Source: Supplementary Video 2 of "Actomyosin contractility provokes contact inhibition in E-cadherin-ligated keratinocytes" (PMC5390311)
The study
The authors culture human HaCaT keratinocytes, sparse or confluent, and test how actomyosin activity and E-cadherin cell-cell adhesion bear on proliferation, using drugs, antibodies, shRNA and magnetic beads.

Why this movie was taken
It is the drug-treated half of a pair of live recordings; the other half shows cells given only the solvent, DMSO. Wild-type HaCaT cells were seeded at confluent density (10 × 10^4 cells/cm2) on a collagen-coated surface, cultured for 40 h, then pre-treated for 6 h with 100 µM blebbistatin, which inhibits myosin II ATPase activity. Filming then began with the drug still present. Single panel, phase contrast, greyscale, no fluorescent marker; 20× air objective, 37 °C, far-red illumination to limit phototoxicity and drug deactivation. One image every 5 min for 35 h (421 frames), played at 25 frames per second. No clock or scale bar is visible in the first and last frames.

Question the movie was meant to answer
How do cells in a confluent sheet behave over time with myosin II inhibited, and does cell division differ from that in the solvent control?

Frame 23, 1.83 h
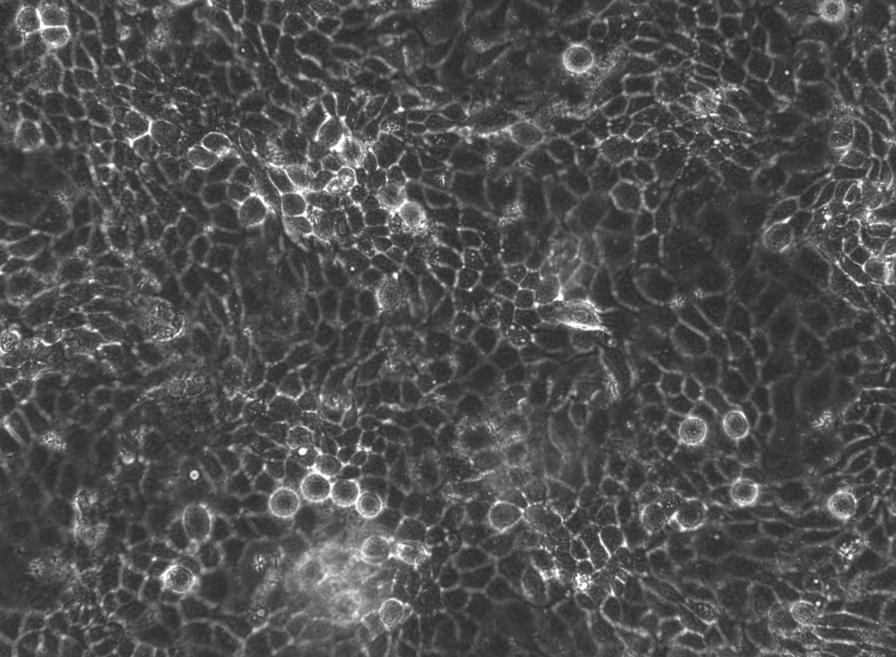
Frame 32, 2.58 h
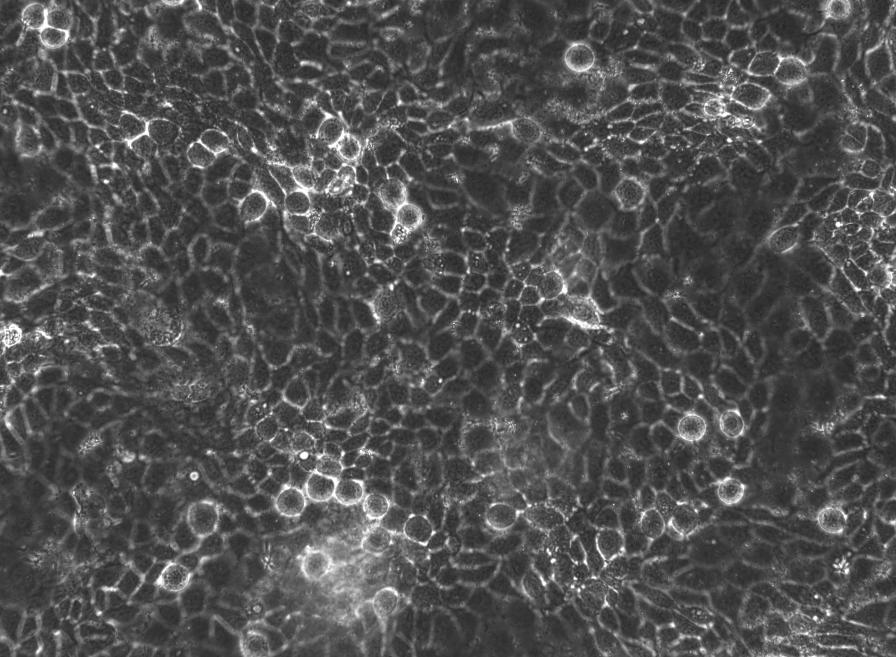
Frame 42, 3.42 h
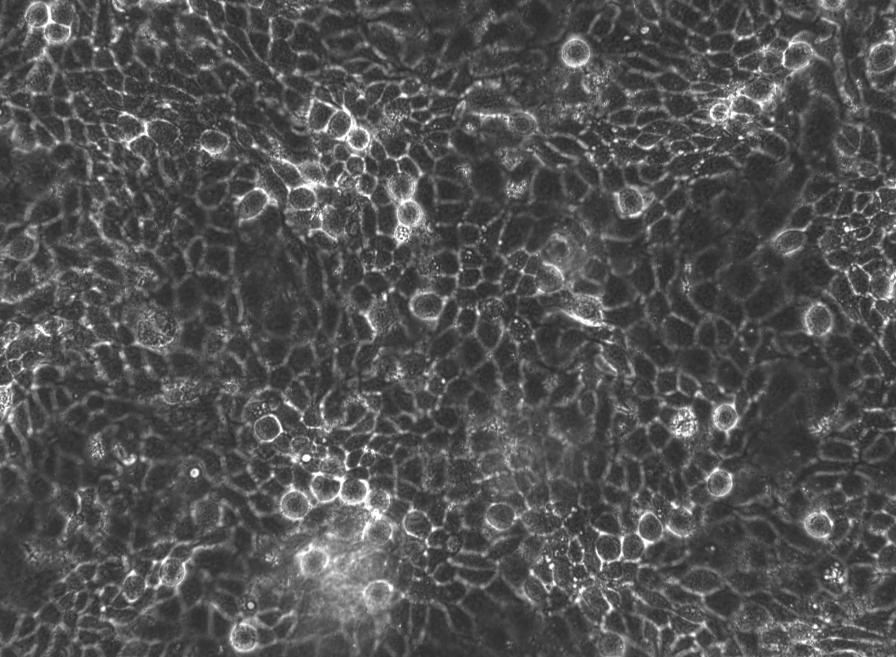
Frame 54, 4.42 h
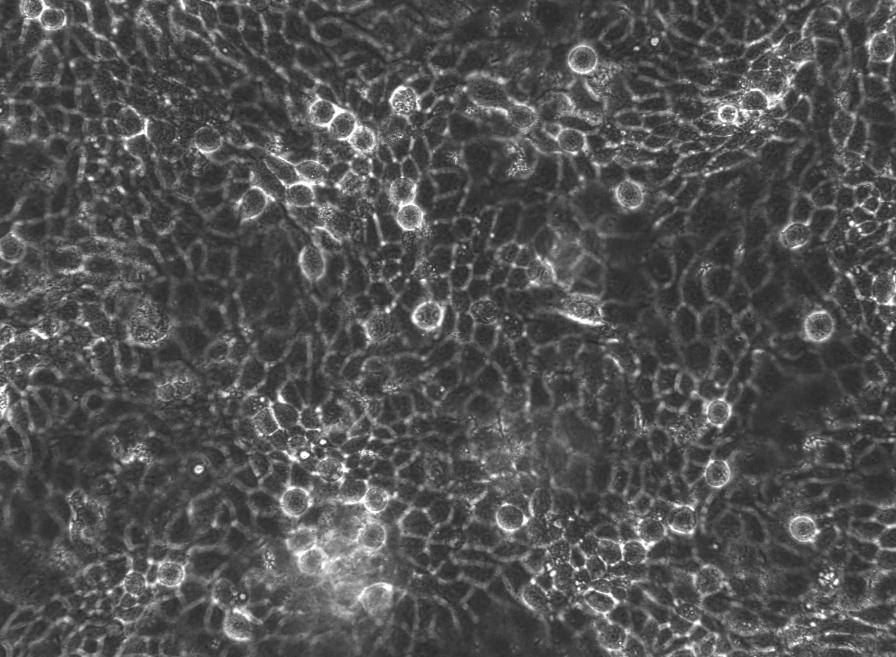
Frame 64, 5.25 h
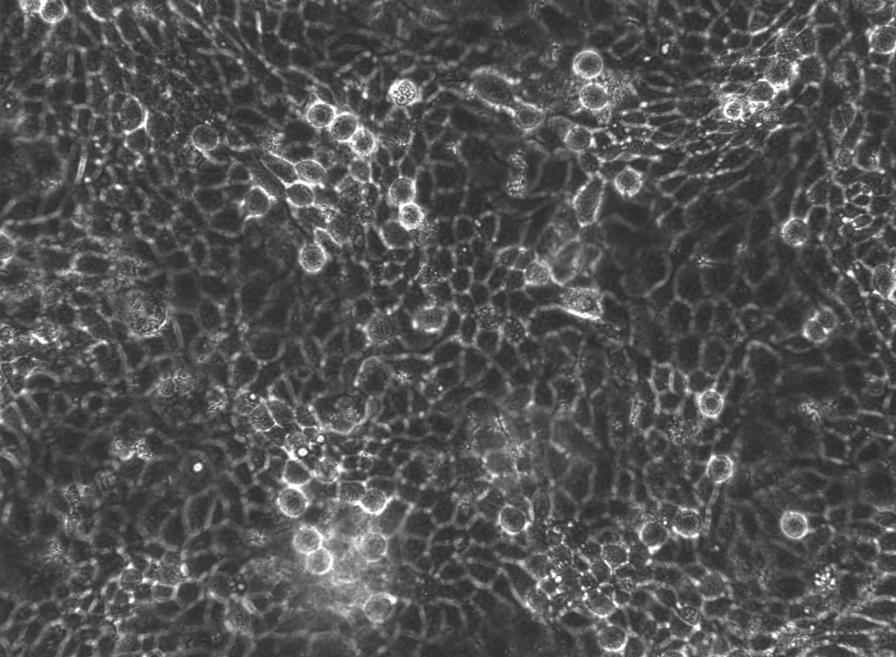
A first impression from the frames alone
One cell stays round for about 15 hours before turning granular. The cell contracts from a polygon by about 1.8-2 h, is a bright-rimmed sphere from about 3 h to about 16-17 h in the sampled close-ups, and becomes granular by about 18 h. The notes record its end but not this extraordinary duration. Neighbours under the same drug leave rounding within one to two hours. Failed cytokinesis alone does not predict this, because a cell that cannot furrow should still exit mitosis and respread. A durable spindle checkpoint arrest, or a viable cell that rounded outside mitosis, would explain it better. Which one applies is inference, as the chromosomes are not visible.

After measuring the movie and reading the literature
A long-lived round cell, also common without drug
One skin cell in the myosin-blocked sheet really does stay a smooth sphere for about 14 hours before turning granular, but other cells stay round for 10 hours or more in the undrugged control too, so long rounding needs no drug; why this cell rounded, and unusually slowly, is untested.

The first reader picked one cell in a confluent HaCaT sheet under blebbistatin that seemed to stay round for about 15 hours. What cannot be tested comes first: there is no chromosome marker, no z-stack and only one field per condition, so the cause of the rounding stays open.

The observation is right. Tracked through every 5-minute frame, with no step above 6 pixels, it is one cell. It shrinks slowly from about 1.8 h, is a smooth sphere until 16.3 h and then turns granular. A brightness rule gives 13.8 h.

Its claimed rarity does not hold. In the same film another cell is round for at least 13.8 h, and four more for about 8-9 h or longer. In DMSO, 16 of 123 tracked rings last at least 10 h, against 4 of 54 under blebbistatin, of which 2 survive inspection. At 12 h or more the raw counts tie, 4 and 4, so the blebbistatin share is higher; by eye 2 blebbistatin and 3 clean DMSO cells remain. One DMSO cell is round for about 18.8 h. These numbers are too small for a difference in either direction, but they show that the drug is not needed for long rounding followed by granular collapse.

The control does not settle why this cell rounded. All 10 DMSO long-rounders with a visible onset, and 2 of 3 clean blebbistatin ones of at least 8 h, round within about 20-50 minutes, whereas the target takes about 2.5 h and stays faceted. So DMSO matches the duration and end but not the onset. For the target, slow shrinkage and the absence of a plate or furrow favour a cell rounding outside mitosis, perhaps leaving a crowded sheet; I give this 0.55. A general block to mitotic exit is unlikely, since another blebbistatin cell attempts a furrow after about 1.5 h. Toxicity may have timed its death, since the authors note death after 15 h of drug.

For some other long-round cells a prolonged mitosis is a fair rival: they round fast, 2-3 of 9 zoomed DMSO cells show ambiguous bars, and one respreads after about 11.5 h.

The paper uses these films only for division counts over 5 h and shows one blebbistatin death. The nearest opened work describes shrinkage and extrusion of crowded MDCK cells. What is left is a caution: in these two films, a long-round cell should not be scored as a division or as a drug effect by shape alone. Interest is low.

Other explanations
1. Prolonged mitosis ending in death: about 0.25 for the target; quite possible for other long-rounders. For: fast rounding in 10 of 10 DMSO cells with visible onset; bar-like interiors in about 2-3 of 9 DMSO cells zoomed (clearest at (812,106)); one DMSO cell, (210,510), stays round for about 11.5 h and then respreads into the sheet around frames 156-174, as mitotic slippage, or a living non-mitotic cell, would. Against for the target: 2.5 h onset, no bar; another blebbistatin cell reaches a furrow in about 1.5 h and regresses, so the drug does not generally block mitotic exit. Bars may also be optical: the rim is a phase halo.
2. Blebbistatin toxicity as cause of rounding: about 0.15. The authors note significant death after >15 h; the target turns granular after 22.5 h of drug. Its slow onset is matched in no DMSO cell checked, so a drug effect on how it rounded is not excluded; duration and granular end need no drug.
3. Failed cytokinesis then death, as in Video 3: <0.05; that cell respreads before dying.
4. Replacement by another cell: <0.03.
5. Imaging or culture stress common to both films: not testable here.

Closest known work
Nearest opened: PMC12571905 (passages): crowded live MDCK cells shrink with phase-bright junctions, extrude and die; blebbistatin or Y-27632 raises shrinking cells about 23-fold. Same: shrinkage with a bright border in a crowded sheet, then death. Differs: MDCK, transient shrinkage, no hours-long sphere. What is left: only the 8-19 h duration in HaCaT, in both conditions.
PMC3441704 (passages): confluent primary keratinocytes push cells into the medium; no single-cell timing.
PMC5029634 (passages): head-and-neck cells dying in mitosis under cisplatin spend 126 min there on average; HaCaT mostly die in interphase. A different drug.
Abstracts only: PMC4337653, PMC11378474 (crowding extrusion), PMC4069014 (keratinocyte detachment).
PMC5390311 (source, passages).

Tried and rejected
Full-resolution ring detection timed out; rerun at half resolution. Track length rejected: granular and static objects also score. Smooth-interior rule used instead; it recovers the target as positive control but 2 of its 4 blebbistatin runs >=10 h failed the eye check. Ring radius does not separate mitotic from other round cells. Interior bars: none convincing in the target, ambiguous in DMSO. My first view that DMSO and the target show one process was dropped after the onset test. Searches found no direct match for hours-long HaCaT rounding.

